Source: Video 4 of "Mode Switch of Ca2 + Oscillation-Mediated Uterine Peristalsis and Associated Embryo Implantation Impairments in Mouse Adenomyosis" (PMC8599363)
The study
The authors cut the mouse uterus crosswise into living slices 250 µm thick, keep them perfused at about 33°C, and film them to compare spontaneous muscle activity in control mice and in mice given tamoxifen as newborns to induce adenomyosis (endometrial tissue within the uterine muscle).

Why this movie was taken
It is the original recording behind part of a trace from a tamoxifen-treated CD-1 female at about postnatal day 55, in estrus. A control slice is shown in a separate movie. According to the text, these recordings were made without calcium dye, by phase contrast at 1 frame per second; the tissue appears bright on black here, so the display mode is uncertain, and brightness should not be read as calcium. Single panel, one whole slice, no drug mentioned. The clock (apparently min:s) runs from 00:00 to 02:30. Scale bar 200 µm.

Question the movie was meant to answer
Does the slice change in area or shape on its own, and if so when, by how much, for how long and in what pattern over time?

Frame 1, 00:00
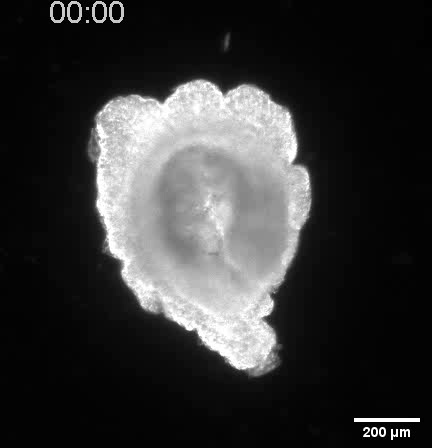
This is a living ring of uterine wall from a mouse treated with tamoxifen as a newborn, about 0.65 by 0.9 mm across. Smooth muscle surrounds the endometrium, whose stroma and glands line a collapsed lumen, probably the irregular bright cleft at the centre. The granular, scalloped rim is probably longitudinal muscle, its bundles cut end-on as rounded lobes; the smoother band inside it would be circular muscle, and the pointed extension may be the mesometrial attachment. No label confirms these layers, and I cannot identify endometrium invading the muscle here.

In uterine muscle generally, spontaneous depolarisation opens L-type calcium channels, calcium activates myosin light-chain kinase, and gap junctions spread excitation between cells. Circular fibres lie roughly in the slice plane, so their shortening should constrict the ring and squeeze the endometrium. Longitudinal fibres run through the slice, so their shortening should mainly thicken their bundles. With no drug mentioned, the experiment asks whether the diseased wall generates such activity itself, and in what rhythm.

At 00:00 the slice is intact, with a broad profile and clefts separating its outer lobes. That suggests relaxation, but one frame cannot separate rest from sustained tone, so this outline serves only as the starting reference.

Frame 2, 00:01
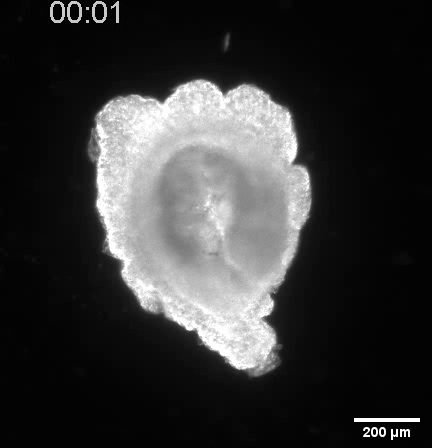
The uterine wall is mechanically quiet over this second: the muscle neither shortens nor lengthens detectably. The outer lobes, the clefts between them, the pointed extension and the central cleft all keep their positions, so neither the circular layer nor the longitudinal bundles produced a visible twitch. The endometrium looks slightly smoother, but none of its borders moved; that is a change in image compression, not tissue movement.

One still second says little about rhythm. In uterine muscle generally, a phasic contraction takes several seconds to develop, because calcium entry must be followed by myosin phosphorylation and slow cross-bridge cycling. The slice could therefore be resting between contractions, holding a steady tone, or already electrically active but not yet shortening, and without a calcium signal these cannot be told apart. The stillness does make the 00:00 outline a stable baseline for judging later changes in area.

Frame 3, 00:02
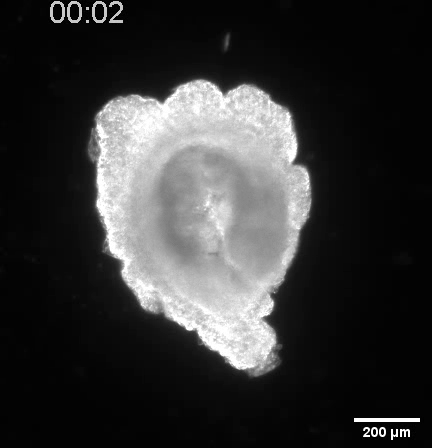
The uterine wall stays mechanically still for a second consecutive second. The outer muscle lobes keep their width and the clefts between them stay equally open, so the probable longitudinal bundles have not thickened. The border between muscle and endometrium and the central cleft also hold their positions, so the circular layer is not tightening around the endometrium. The slightly finer texture of the endometrium comes with no displacement and is again image compression.

Two still seconds make it less likely that the recording began in the fast part of a contraction or relaxation, when the outline should drift measurably from frame to frame. The muscle is more likely at a steady level of force, either resting between contractions or holding constant tone. A very slow change remains possible, and only a later shortening or lengthening from this outline can separate these states.

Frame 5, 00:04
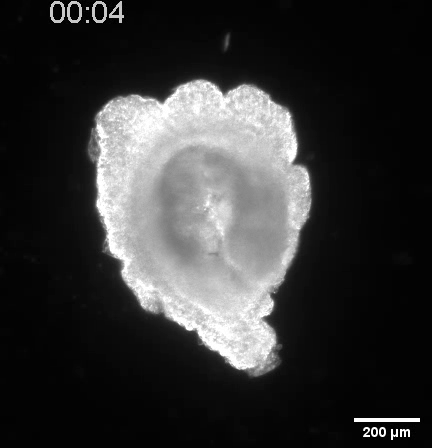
The uterine wall remains mechanically still through 00:04, so no spontaneous contraction has visibly begun in the first four seconds. The muscle lobes, the clefts between them, the pointed extension, and the border with the endometrium all stay in place. No single bundle shortens ahead of the others either, so there is no sign of a local contraction that might later spread around the ring.

The longitudinal fibres run through the slice, and their shortening could also lift or tilt the tissue out of focus. The granular texture of the rim stays about equally sharp, which gives no hint of such movement, although a small shift in depth could be missed.

Four seconds is still short compared with the pauses between phasic contractions in uterine muscle, which often last tens of seconds or more. This stillness therefore fits an ordinary quiet interval as well as steady tone, and says nothing yet about whether the tamoxifen-treated wall has an altered rhythm.

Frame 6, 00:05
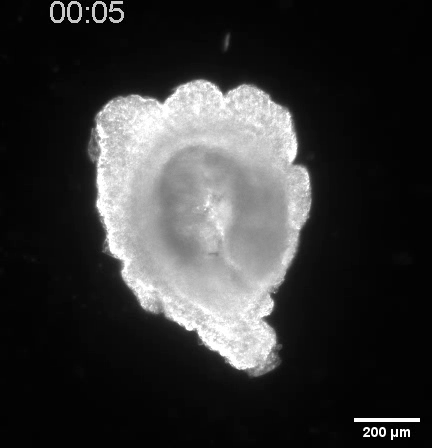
The uterine wall is still mechanically quiet at 00:05, with no shortening or lengthening of either muscle layer. The outer lobes, the border between muscle and endometrium, and the fine bright points along the central cleft all keep their positions. Those points matter because soft endometrium would be pushed or sheared by even a slight, uneven squeeze from the circular layer, so their stability argues against a small contraction hidden by an unchanged outer rim.

Five seconds without drift strengthens the view that force across the slice is balanced, whether at rest or under constant tone. Electrical activity or calcium entry too weak or too recent to move the tissue would not show here.

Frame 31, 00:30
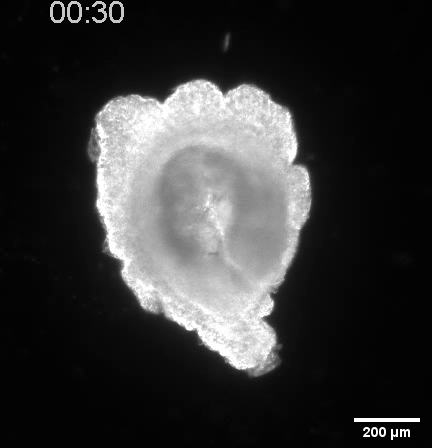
The uterine wall stays mechanically quiet without a break from 00:05 to 00:30, so neither muscle layer shortens and relaxes unseen in this interval. In every second the outer lobes, the pointed extension and the flanks hold their places, and the area of the slice varies by less than about 0.1%. Small differences in the bright texture along the central cleft come without any shift of its edges, so they do not show the endometrium being squeezed.

This continuous stillness excludes brief twitches that shift the outline, local contractions starting in one bundle, and any drift in tone. The muscle is probably in a true quiet interval, with calcium entry too low to drive visible shortening, although constant tone would look the same. Half a minute of rest fits the long pauses of phasic uterine activity; in non-pregnant rats, electrical bursts come on average less than once a minute (PMC10973447).

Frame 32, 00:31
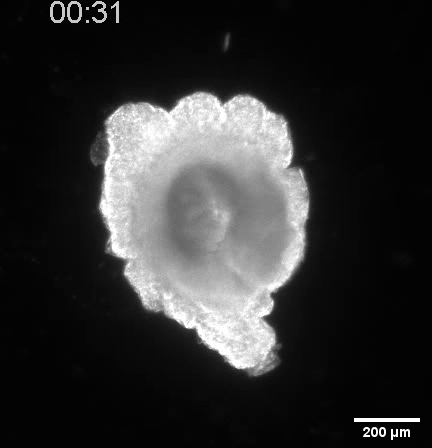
The uterine wall has begun its first visible contraction, ending the quiet interval between 00:30 and 00:31. The muscle opposite the pointed extension pulls inward by about 38 µm and its shoulders by about 15–20 µm, while the extension stays put, which rules out drift of the whole slice. The slice loses about 7% of its area in this one second.

The circular layer is probably leading: neighbouring lobes crowd together, the middle one narrowing by roughly a tenth, and the endometrial border moves inward as the wall there thickens slightly. The flank beside the extension does the opposite and bulges outward by nearly 25 µm. Its muscle rim thickens there from about 35 to 55–60 µm, so it is not simply being stretched. Its longitudinal bundles may be shortening through the slice and swelling in cross-section, or muscle may be crowding against the fixed extension or coming into view from another depth. The bright central cleft blurs, so the squeezed endometrium has probably folded or shifted in depth.

Such broad recruitment within a second suggests that excitation spread quickly through coupled cells. A fluorescence recording of another slice from this study, probably reporting calcium, shows most of the circular layer lighting up within about a second. Shortening started faster than the several seconds I expected; the peak may still lie ahead.

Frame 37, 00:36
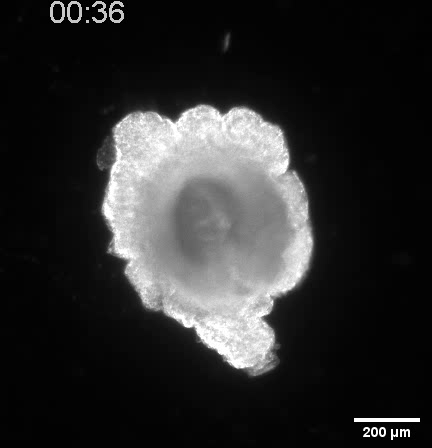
The contraction continues through 00:36 but slows, so the muscle may be nearing peak shortening. The wall opposite the pointed extension moves inward another 39 µm or so, at about 10–13 µm per second at first and roughly half that by the end, and nothing has yet relengthened. Such slowing is expected as calcium entry wanes or as resistance from compressed tissue builds; this movie cannot separate these.

The lobes at that end crowd further, the middle one narrowing by about another tenth, and the endometrial border moves in with them while the wall there barely thickens. That fits shortening around the circumference, probably by the circular layer. The slice is now about 8% shorter and 12% smaller in area than at rest. Since tissue keeps its volume, some must have moved out of the plane, probably with endometrium bulging from the open cut faces; the fading of the central cleft agrees.

The flank beside the extension bulges outward by a further 30 µm or so. Most of this is thickening of its muscle rim, now about 80 µm or twice its resting value. Close to the extension the rim's inner border is also pushed outward, by up to about 25 µm from rest, so displaced endometrium probably contributes there. Swelling of active longitudinal bundles, or muscle shifting in from another depth, probably explains the rest.

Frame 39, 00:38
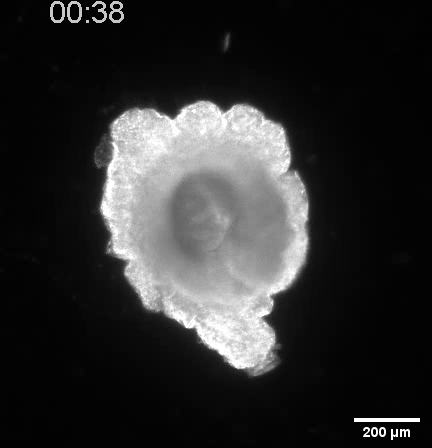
The uterine muscle eases slightly at 00:38, giving back a small part of its shortening. The wall opposite the pointed extension moves outward by about 12 µm, mostly in the first second, out of an inward travel of 75–80 µm. The middle lobe widens again by a few percent and the far flank eases slightly outward, while the extension stays put. The slice regains only about 1.5% of its resting area, so most of the contraction is still held.

The bulge on the flank beside the extension draws in by about 15–18 µm as the opposite wall eases, and its muscle rim thins from about 80 to 65 µm. The rim therefore gives up its thickening in step with the relaxation. Synchronous relaxation of longitudinal bundles there would do this, as would muscle slipping back as the squeeze on the ring falls. Some deep endometrial texture reappears as the tissue unfolds or returns into focus.

Underneath, calcium is probably being removed and myosin dephosphorylated, letting the stretched matrix and compressed endometrium push the wall back out. Two seconds of easing cannot tell the end of a brief contraction from a dip within a longer one.

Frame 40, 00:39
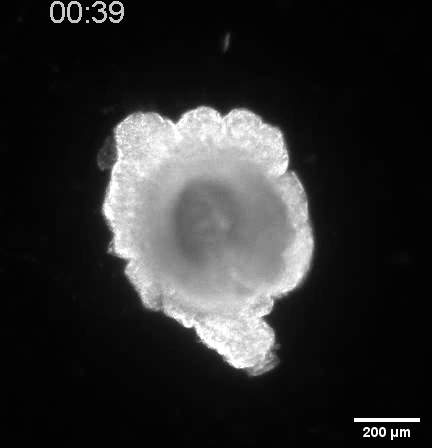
The uterine muscle shortens again at 00:39, before it has relaxed fully, and reaches its tightest state so far. The wall opposite the pointed extension moves back inward by about 17 µm in one second, ending about 5 µm farther in than at 00:36. The far flank follows by about 5–10 µm and the extension stays put. The slice is now 13% below its resting area, so the easing at 00:38 was only a partial dip.

The flank beside the extension bulges out again by about 20 µm and its muscle rim rethickens to about 80 µm. A wall stretched by displaced endometrium should thin, so this repeated thickening favours muscle shortening or crowding in that segment, with endometrial pressure adding to it close to the extension. The endometrial border opposite shifts inward and the deep texture blurs again, as at the first squeeze.

In uterine muscle generally, a contraction is driven by bursts of action potentials, and calcium entering with a new spike can renew force before myosin is fully dephosphorylated. A second burst, or excitation re-entering around the ring, probably explains this, but neither can be seen here.

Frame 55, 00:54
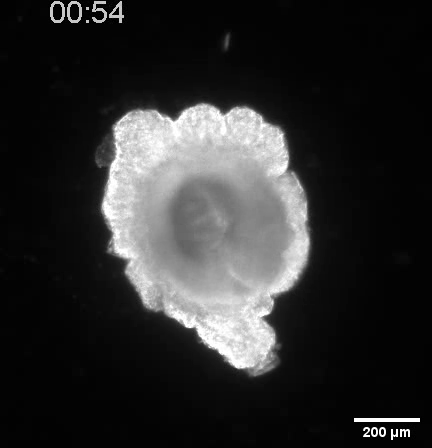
The uterine wall is holding a long contraction with a regular beat on top. Between 00:39 and 00:54 the wall opposite the pointed extension tightens to about 85–87 µm inside its resting position at 00:40, 00:45 and 00:50–00:51. It eases to about 62–70 µm at 00:43, 00:48 and 00:53, so the period is 5 s. Even at its easiest it stays far inward, so shortening has been maintained for over 20 s. Each tightening is quicker than the easing: at 00:44 the wall snaps in by about 22 µm in one second after three seconds of relengthening.

The flank beside the extension beats in step, bulging and thickening as the opposite wall tightens and thinning as it eases, with no lag resolvable at one frame per second. Muscle there may therefore be recruited with the rest of the ring, though crowding against the extension would keep the same time. The endometrial cleft blurs and reappears with each beat. The stillness before 00:30 argues against perfusion pulses.

Probably, repeated spikes renew myosin phosphorylation before relaxation is complete, producing a partly fused contraction. An oscillating plateau potential, known from circular muscle of late-pregnant rats (PMC6002389), could give the same pattern, as could excitation circulating around the ring.

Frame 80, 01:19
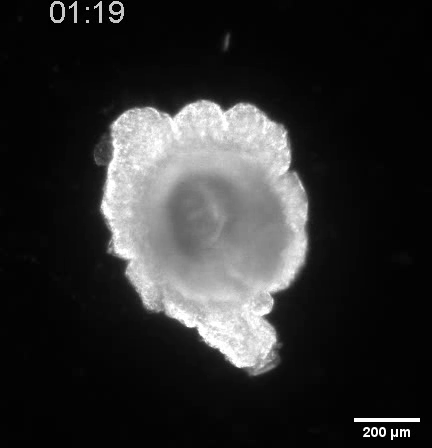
The uterine wall stays contracted and keeps beating through 01:19, with tightenings at 00:55, 01:02, 01:06–01:07, 01:11–01:12 and 01:16. The spacing is about 5 s, except for one gap of 7 s after 00:55, when easing almost stalled for about three seconds before continuing. That irregularity suggests one delayed or weaker excitation, which fits a biological pacemaker better than a mechanical pulse.

The eased phases from 01:00 leave the wall opposite the pointed extension about 54–60 µm inside its resting position, slightly more relaxed than the 62–70 µm of the 00:43–00:53 dips. At 01:19 it is at 62 µm, so relaxation does not deepen steadily. Tightened positions stay at about 82–85 µm, and the tightened slice is still some 14% below its resting area. Strength is therefore being renewed almost fully at each beat, and these frames do not show tone running down.

The beat at 01:16 shows the cycle: the wall is steady from 01:14 to 01:15, snaps inward by about 24 µm in one second, then relengthens over three seconds, fastest between 01:17 and 01:18. The flank beside the extension thickens and bulges at 01:16 and draws back as the wall eases. Fast shortening with slower relaxation suggests brief, coordinated calcium entry, probably a spike, followed by slower calcium removal and myosin dephosphorylation.

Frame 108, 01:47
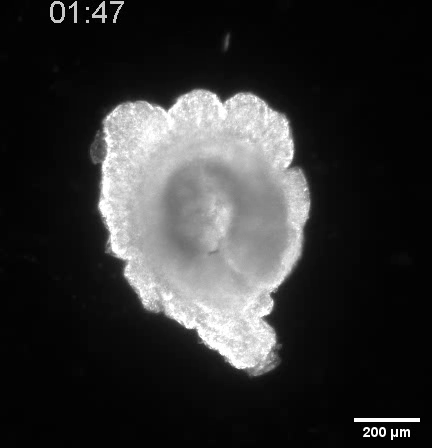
The contraction ends within this interval: the uterine muscle beats twice more, tightening at 01:20–01:21 and at 01:26, then relaxes without interruption. The last beat is full-sized, carrying the wall opposite the pointed extension back to about 84 µm inside its resting position, and the 01:21 squeeze gives the smallest slice area so far, nearly 15% below rest. Excitation therefore seems to stop abruptly rather than fade, about 56 s after the contraction began.

From 01:26 the wall moves outward smoothly, fast at first and then ever more slowly. By 01:47 it is about 30 µm inside its resting position, roughly 30 µm farther out than at 01:19. The middle lobe widens by about 5% over the interval, and the flank beside the extension loses much of its bulge as its muscle rim thins to about 50 µm. Bright texture returns along the central cleft as the endometrium unfolds or comes back into focus.

Twenty seconds without a beat, against an earlier period of 5 s, means the beating has stopped. Spikes have probably ceased and calcium has fallen. The missing recovery could be residual tone, very slow relaxation or incomplete elastic recoil.

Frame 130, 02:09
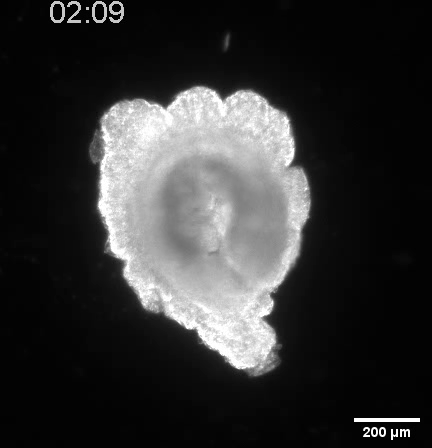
The uterine muscle keeps relengthening slowly, with no beat at any time between 01:47 and 02:09. Since 01:47 the wall opposite the pointed extension has moved out by about 9 µm, with the adjoining lobes and the endometrial border following. The flank beside the extension draws in by about 6 µm over the same time and its rim thins a little more, so both ends of the deformation are unwinding together. The slice is now about 4% below its resting area. The central cleft and faint concentric bands in the probable circular layer are clearer, so deep tissue is probably unfolding or returning to focus.

Recovery is slowing: from 02:04 to 02:09 the wall creeps outward by only a micrometre or so. No small contraction interrupts it, so excitation has been absent, or too weak to shorten the muscle, since the last beat.

That wall remains about 20 µm inside its resting position. Its continued outward creep means the deficit at 01:47 was not all permanent deformation. Slowly detaching cross-bridges, waning residual calcium or viscous recoil of the matrix and endometrium could each produce this tail; the movie cannot separate them.

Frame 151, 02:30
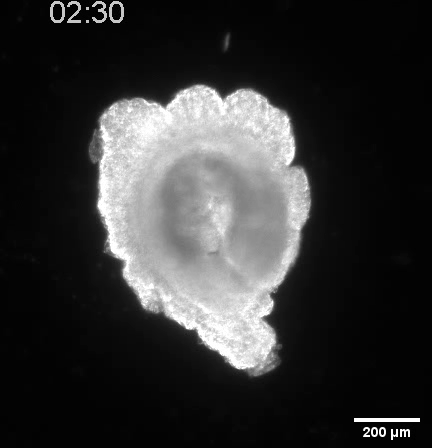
The uterine muscle is in the slow tail of relaxation, with no second contraction. Since 02:09 the wall opposite the pointed extension has moved out by about 5 µm, the endometrial border there has followed, and from 02:25 to 02:30 it moves by about 1 µm at most. It is still about 16 µm inside its resting position, and the slice is 3% below its resting area. The flank beside the extension draws in by another 3 µm or so, a similar fraction of what remained, so the whole ring is recovering at one slow pace. Slow cross-bridge detachment, residual calcium or viscous recoil of the matrix and endometrium could each set that pace.

Across the movie, this undrugged slice produced one visible contraction: about 30 s of quiet, fast shortening, a plateau of roughly 56 s with beats about 5 s apart, then an unbroken relaxation lasting just over a minute. That fits activity generated within the wall, probably a burst of spikes followed by quiet. A single episode gives no interval between contractions, and one slice cannot show whether tamoxifen treatment altered the rhythm.

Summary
The uterine wall generates force within itself. Muscle shortening, probably led by circular fibres, squeezes the endometrium, part of which probably bulges from the open cut faces, and the strained tissue helps push the wall back out. The slice was still until 00:30. By 00:31 the wall opposite the pointed extension had moved inward by about 38 µm, and by 00:36 by about 77 µm. The flank beside the extension bulged as its muscle rim thickened.

The wall then held a contraction with ten partial relaxations, about 5 s apart apart from one 7 s gap, until its last tightening at 01:26. The beats are sawtooth-shaped: the wall relengthens over several seconds, then snaps inward. Relaxations after about 01:00 are on average slightly deeper, but not progressively so, and each re-tightening reaches 81–87 µm. Beating then stops, and the wall relaxes smoothly and ever more slowly, remaining about 16 µm inside its starting position at 02:30.

Repeated spikes, or an oscillating plateau potential, renewing calcium entry before myosin is dephosphorylated probably explain this, although neither voltage nor calcium was recorded.

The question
Yes. With no drug mentioned, the slice changed shape and area in one episode starting at 00:30–00:31. The contracted, beating phase lasted about 56 s, and incomplete relaxation occupied the remaining minute. At 00:36 the distance from the extension to the opposite wall had fallen by about 8% and area by about 12%. During the beats area swung between about 10–11% and 13–15% below rest, with a minimum of nearly 15% at 01:21, and at 02:30 it was still 3% below.

The frames at 00:05, 00:36, 01:19 and 02:30 show rest, contraction, the beating phase and recovery. The outline is still in every frame before the start and shows no beat after 01:26.

The answer is clear for this episode, but only partial overall. One episode gives no interval between contractions. A companion slice filmed in the same way, probably the control, gives several brief contractions of about 1–2% of its area, some paired, without a held, beating plateau. That contrast is striking, but one slice of each cannot establish an effect of disease, and the two differ greatly in size.

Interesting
1. The beats keep a period near 5 s, and each tightening returns to nearly the same limit until the last full-sized beat. A pacemaker may deliver near-equal spikes on a supporting tone, and compressed tissue may set the limit. The pattern is clear, but the mechanism is a guess. Simultaneous calcium and force recording, with and without an L-type channel blocker, would test it.

2. One flank bulges, in step with each tightening of the opposite wall, while its muscle rim doubles from about 35–40 to 80–85 µm. Passive stretching should thin it. Longitudinal bundles may be shortening through the slice and swelling, or muscle may crowd against the extension or come into view from another depth; endometrium pushes outward too, but mainly close to the extension. I am confident of the thickening and its timing to about 1 s, but not of its cause or any link to adenomyosis. Imaging calcium and slice thickness in that flank, then staining for smooth muscle actin and endometrial markers, could separate these.

3. Contraction begins abruptly, with no visible precursor, and beating ends just as suddenly. This suggests a threshold in a coupled network, or re-entry around the ring. I am confident of the mechanical timing only to about 1 s. Faster voltage imaging could locate the start. Cutting the ring would test re-entry, and gap-junction block would test coupling.

